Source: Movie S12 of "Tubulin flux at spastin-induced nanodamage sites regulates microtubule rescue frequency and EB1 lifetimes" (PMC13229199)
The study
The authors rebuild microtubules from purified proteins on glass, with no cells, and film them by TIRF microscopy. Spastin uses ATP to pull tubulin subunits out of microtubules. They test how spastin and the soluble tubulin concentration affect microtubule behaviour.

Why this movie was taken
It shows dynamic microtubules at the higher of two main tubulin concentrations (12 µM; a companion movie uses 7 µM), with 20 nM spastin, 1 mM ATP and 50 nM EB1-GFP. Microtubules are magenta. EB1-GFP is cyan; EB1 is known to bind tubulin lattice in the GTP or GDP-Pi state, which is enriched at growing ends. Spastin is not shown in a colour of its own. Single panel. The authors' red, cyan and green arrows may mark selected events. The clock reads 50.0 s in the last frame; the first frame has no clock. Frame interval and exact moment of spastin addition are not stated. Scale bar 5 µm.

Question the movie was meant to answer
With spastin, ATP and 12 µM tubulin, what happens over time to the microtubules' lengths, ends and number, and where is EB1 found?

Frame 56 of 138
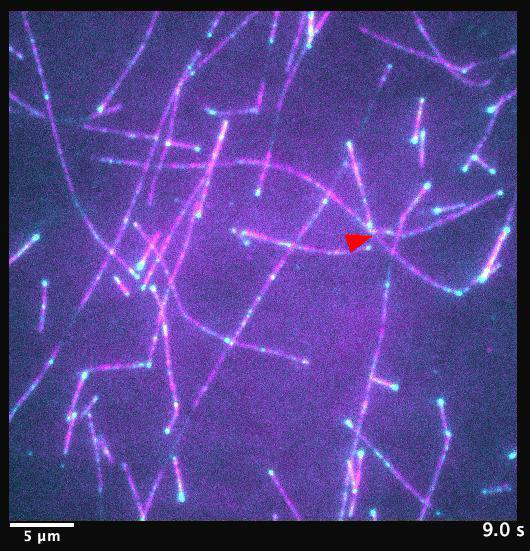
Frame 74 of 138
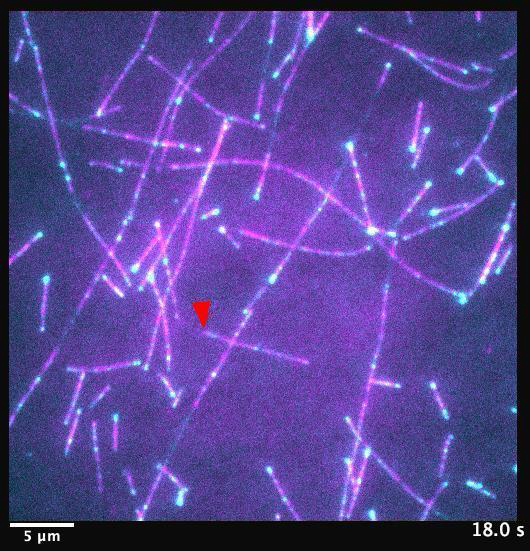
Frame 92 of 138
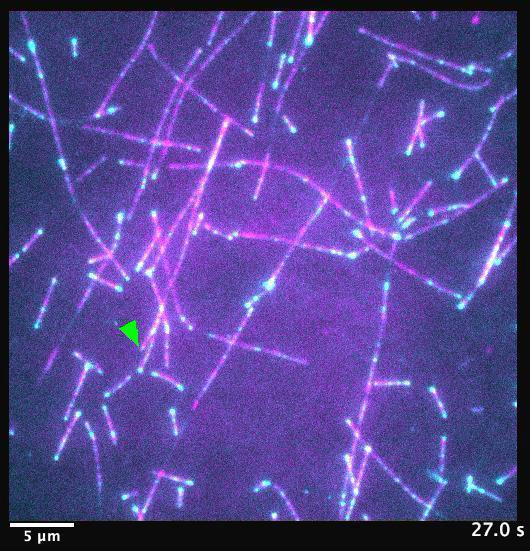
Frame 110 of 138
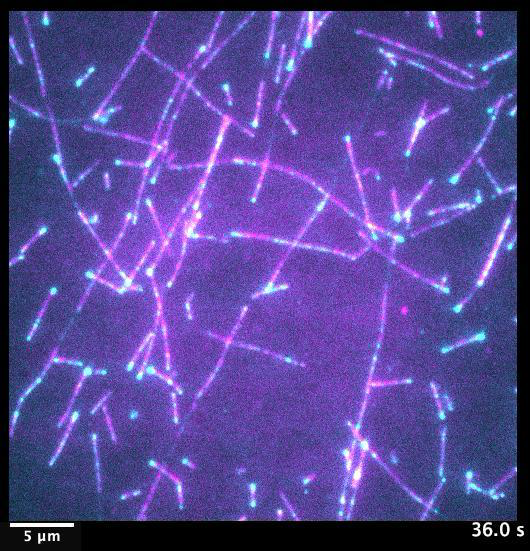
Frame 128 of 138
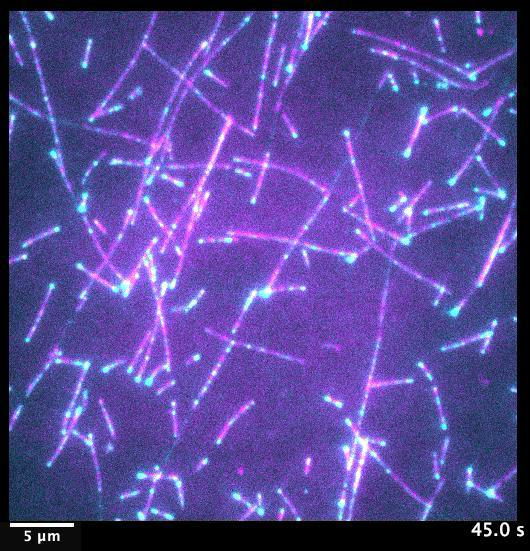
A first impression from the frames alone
A growing end inside a still-connected shaft seems to push its own lattice sideways before the shaft parts. Seen: after EB1 rises at two places, the upper spot creeps toward the lower one at about 3 µm per minute. The stretch between is dim near 18 s, EB1-rich and kinked by 27 s, straighter at 28-30 s, and separated by 32-34 s. A separate piece that landed near 36.5 s lengthens at a similar rate, about 3.5 µm per minute, so the creep suits tip growth. Inference: a partly cut shaft may regain a growing end that presses on lattice still attached across the wound, so regrowth itself buckles and completes the break. Repair and severing would then be mechanically coupled, not simple rivals. The alternative is a second microtubule growing along the diagonal.

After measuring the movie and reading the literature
Microtubule was cut before it kinked, not after
In the one microtubule that seemed to buckle itself apart while still in one piece, gaps and loose ends appear before the main kink, so it most likely had already been cut and a regrowing end lay alongside the loose middle piece.

The first reader saw a bright EB1 spot creep along one long microtubule, a kink between two spots, and then a break. It proposed that a growing end inside a still-connected shaft buckles the shaft and completes its break. The parts are real, but their order is different. Everything below concerns one microtubule.

What speaks against my reading comes first. The line looks continuous again at 22-26.5 s. Tubulin signal at the upper site later reaches 1.94 times the single shaft, which I first took as two overlapping filaments. But EB1 signal leaks into the tubulin colour. Corrected, the ratio is 1.55-1.72, and a speckle on the uncut shaft was about 1.5 times shaft already. The intensity test is therefore inconclusive. The creep, 3.4-4.0 µm/min after 21 s, is also faster than the paper's mean growth rates.

The evidence that the shaft was cut before the main kink is more direct. Below the upper spot, tubulin falls from 372±18 to 79±17 at 18.5-20 s; the same measure reads 3±17 in the later undisputed gap. Removing leakage brings the early value to -4 to 29, that is, empty. At the lower spot EB1 doubles at 18 s, and at 20.5-21.5 s two ends lie side by side in both colours. The added contour through the kink never exceeds 0.13 µm and does not follow the 0.77 µm advance, which fails the first reader's own contour test. From 31.5 s the middle piece shows a free tail beyond the upper end and swings as one rod.

I infer that two breaks released a middle fragment, and that it stayed near its neighbours under methylcellulose while an end regrew beside it. A thin bridge of a few protofilaments, or another microtubule lying there, cannot be fully excluded. What caused the kink is untested.

At three other readable break sites in this movie, none showed a creeping tip buckling an attached shaft; at two, loose pieces stayed touching and tilted, and one briefly looked rejoined. Of two other movies opened, none showed it clearly, and S6 was seen only coarsely.

The paper shows severing, regrowth of cut ends beside a gap, and fluctuating unpinned pieces and notes bundling. Laser-damaged microtubules that bend and then break or straighten are published. Only a minor caution remains: overlapping cut pieces can pass for a healed shaft.

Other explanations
1) First reader: a tip presses on lattice still joined across the wound and completes the break. Needs continuity and contour gain matching the advance. Against: gap and side-by-side ends come first; contour gain at most 0.13 µm and not tracking 0.77 µm of creep. For: the line looks continuous at f82-91, and a few-protofilament bridge cannot be resolved. About 0.07.
2) A separate microtubule from elsewhere lying along the diagonal. For: a crossing rod and raised intensity. Against: no landing seen, rod lies where the old stretch was. About 0.08; it also refutes the first reader.
3) Stretch merely lifted out of the TIRF field, shaft intact until 31 s. For: dim middle, recovery later. Against: side-by-side ends at the lower site. About 0.03.
4) As an added factor, not an alternative: the regrowing end nudges the already loose fragment. Not excluded, perhaps 0.25.
5) Drift or splicing. Against: stationary speckles and uniform frame differences.

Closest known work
Nearest opened: PMC13229199 (source): severing, EB1-marked regrowth, fluctuation of unpinned pieces, bundling. Same process; this single event is not described.
PMC7280784 (CLASP repair; passages opened): laser-damaged microtubules bend at the wound and then straighten or break, and severed ends can regrow immediately. Same bend-then-break look; here a gap and separate ends precede the main kink.
PMC13159159 (kinesin buckling; abstract opening only): external motors, none here.
The 2018 Science paper on severing-enzyme amplification is cited in the SI, not found or opened.
Left as new: only the look-alike of a healed shaft made by overlapping cut pieces, a minor caution.

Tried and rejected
First kymograph misaligned, refitted. The lower-spot slope of a check is not used because its track jumps after f100. The raw 1.94-fold step was withdrawn as proof of two filaments after the leakage test. The right-hand S12 cluster was too crowded. Lower-shaft speckle correlation falls too low after f90 to exclude small axial movement.

